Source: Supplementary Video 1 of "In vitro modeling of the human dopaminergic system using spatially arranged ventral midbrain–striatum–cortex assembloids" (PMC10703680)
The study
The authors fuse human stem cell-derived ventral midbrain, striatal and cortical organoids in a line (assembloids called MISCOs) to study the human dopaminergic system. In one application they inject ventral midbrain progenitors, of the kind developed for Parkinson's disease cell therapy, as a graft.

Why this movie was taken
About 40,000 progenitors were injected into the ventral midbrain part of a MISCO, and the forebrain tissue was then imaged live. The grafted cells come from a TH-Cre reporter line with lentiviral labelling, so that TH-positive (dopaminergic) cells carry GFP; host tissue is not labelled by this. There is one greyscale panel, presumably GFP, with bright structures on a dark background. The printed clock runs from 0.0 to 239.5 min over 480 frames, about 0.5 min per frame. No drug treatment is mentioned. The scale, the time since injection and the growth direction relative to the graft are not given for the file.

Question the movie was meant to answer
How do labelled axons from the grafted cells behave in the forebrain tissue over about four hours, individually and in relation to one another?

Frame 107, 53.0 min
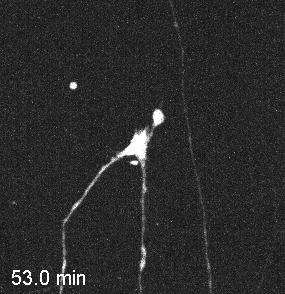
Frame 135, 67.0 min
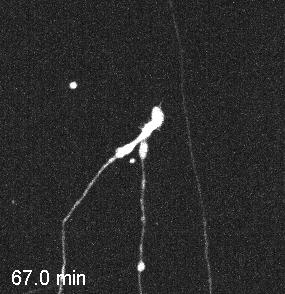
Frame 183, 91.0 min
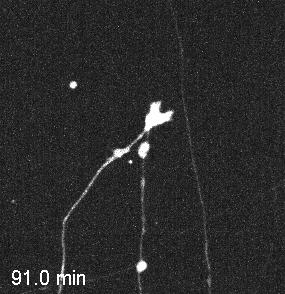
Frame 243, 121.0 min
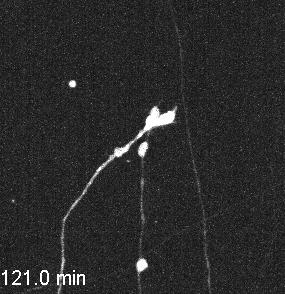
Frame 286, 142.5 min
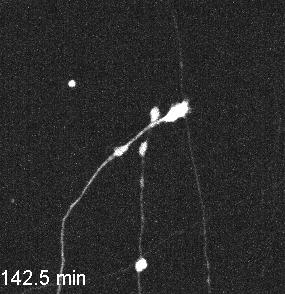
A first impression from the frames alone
Possible slow separation of one axon where another crossed it. The neighbour has a continuous visible shaft up to its cone at about 41-47 min. After the follower's cone occupies the contact and leaves, the neighbour ends visibly in an oval with only a barely detectable thread beyond. This resembles an axon thinning or being pinched at a contact. Contact-triggered local degeneration, mechanical stretching or light damage are possible. The oval does not spring back, so a sudden cut under tension is unlikely, and traces of thread near the end argue against complete separation.

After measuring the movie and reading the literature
Crossed axon thins but probably stays joined
After one labelled nerve fibre grew across another, the crossed fibre looked cut in two, but averaged frames show a thread still bridging the gap, about half as bright as the rest of that fibre and not fading faster than it, in this one event.

This rests on one event, and neither membrane continuity nor cause can be tested with a single GFP channel.

Two labelled axons meet. The 'follower' touches the shaft of its 'neighbour' at about 15-19 min, spreads on it, climbs to the neighbour's cone, pauses, and leaves to the upper right. The neighbour then seems to end in an oval below the follower's shaft, with a lobe above it.

Averaged frames show a thread across the gap. It exceeds the control mean in 9 of 9 windows from 110 min to the end: by 4-6.5 sd on a fixed path, but by only 1.4-4.3 sd when gap and control are both traced by their maxima. It follows its own line and is not the follower's halo.

The local thinning is real as a brightness difference. Before contact and during it the future gap was as bright as the rest of the neighbour's shaft (ratio to median 0.96 and 1.36). Afterwards it was 0.39-0.72, dimmer than all 21 other segments in 6 of 9 windows and among the three dimmest in every one. My first comparison hid this by using a thin stretch. The ratio does not clearly fall with time, so slow continuing separation is not supported; a separation completed while the follower's cone covered the site cannot be excluded.

The oval stays in place and shrinks. The lobe lies where the neighbour's cone was and keeps its size for about 70 min. These fit a continuous axon but prove little: cut zebrafish axons start to fragment only after about three hours, and some do not die back acutely. A droplet that did detach vanished in about 80 min.

The follower also crossed a third axon. That axon did not stay thinner just below the crossing; above it the measurement fails. So thinning accompanies 1 of 2 crossings. The neighbour's cone stopped and fell back after contact with its shaft, but one case cannot show that contact was the reason. Focus changed early in the film, so absolute calibre changes are unsafe.

The source paper shows the event in Fig. 5f with an arrow at the oval, labelled an axon-axon interaction, and goes no further. The nearest work opened reports up to four-fold calibre change at one site within two hours in live zebrafish axons. What is left as new is the coincidence of a thin place with a crossing.

Verdict: local thinning seen; separation not shown; a continuous axon most likely (about 80%), thinned by the crossing perhaps (25%).

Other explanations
1) Crossing-made stable thinning (25%, part of the main explanation). For: place and time fit; ratio halves. Against: 1 of 2 crossings; the third axon, whose contact depth is unknown, did not thin on the measurable side.

2) Slow continuing separation (8%). For: gap dimmest or nearly so; absolute signal falls from 56 to 39. Against: the whole shaft dims too (median 113 to 52), so the ratio stays about 0.4-0.7 without clear trend.

3) Complete separation before frame 221, thread being a tether or follower remnant (12%). For: the event was hidden under the follower's cone; the follower left a droplet here; absence of fragmentation is not decisive. Against: the thread lies on the line from oval to lobe and persists at least 130 min, while the droplet vanished in about 80 min.

4) Oval is material left by the follower (about 35%, compatible with any of the above). For: appears as the follower's foot withdraws, shrinks like the droplet. Against: it stays on the neighbour's shaft for the rest of the film.

5) Light damage or bleaching. Accounts for some general dimming; cannot by itself give a locally halved ratio. Not testable without a dose series.

6) Focus. The third axon brightened from 21 to 77 (rows 190-230) between frames 20 and 134, so absolute before/after changes are unreliable; within-window ratios are less affected, though a local tilt in depth could mimic thinning.

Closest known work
NEAREST: PMC11661087 (opened): live zebrafish sensory axons show pearls that inflate and deflate, narrowing segments and constriction points, up to four-fold at one site in under two hours. Same: kind, size and pace of change. Differs: no crossing axon. Left as new: only the coincidence with a crossing, in a human dopaminergic graft axon, n = 1.

PMC5855093 (opened): Xenopus retinal growth cones cross (30.43% in vivo), track or fasciculate with axons they meet; in vitro also stall and retract. Same: cone crosses a shaft. Differs: scores the arriving cone, not the crossed axon, in the passages read.

PMC5478281 (opened): shafts adhere, zipper and cross under tension. Differs: no thinning of a crossed axon in the passages read.

PMC11706780 (opened): swellings on thin connectors from membrane mechanics. Differs: nanoscale, no crossing.

PMC3780720 (opened): severed zebrafish axons, fragmentation from about three hours. Same: what separation would look like. Differs: laser cut; shows that absence of early fragmentation does not prove continuity.

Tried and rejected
First comparison of the gap only with rows 168-175: replaced, because it used one of the thinner stretches and understated the local thinning. Single frames: too noisy for the thread. Frames 160-220 in the gap: contaminated by the follower's cone. Frames 20-28 in the gap: the neighbour's cone base was there. Rows 157-164 and 168-175 during contact: overlapped by filopodia. Third axon above the crossing after contact (rows 80-90, negative values) and a check rows 112-124 at frames 191-340: background contaminated. Arguments from lack of retraction or fragmentation: kept only as weak evidence after reading a check. Searches for crossing-induced pinching or severing and for shed growth-cone material: nothing matching in the titles and openings returned.

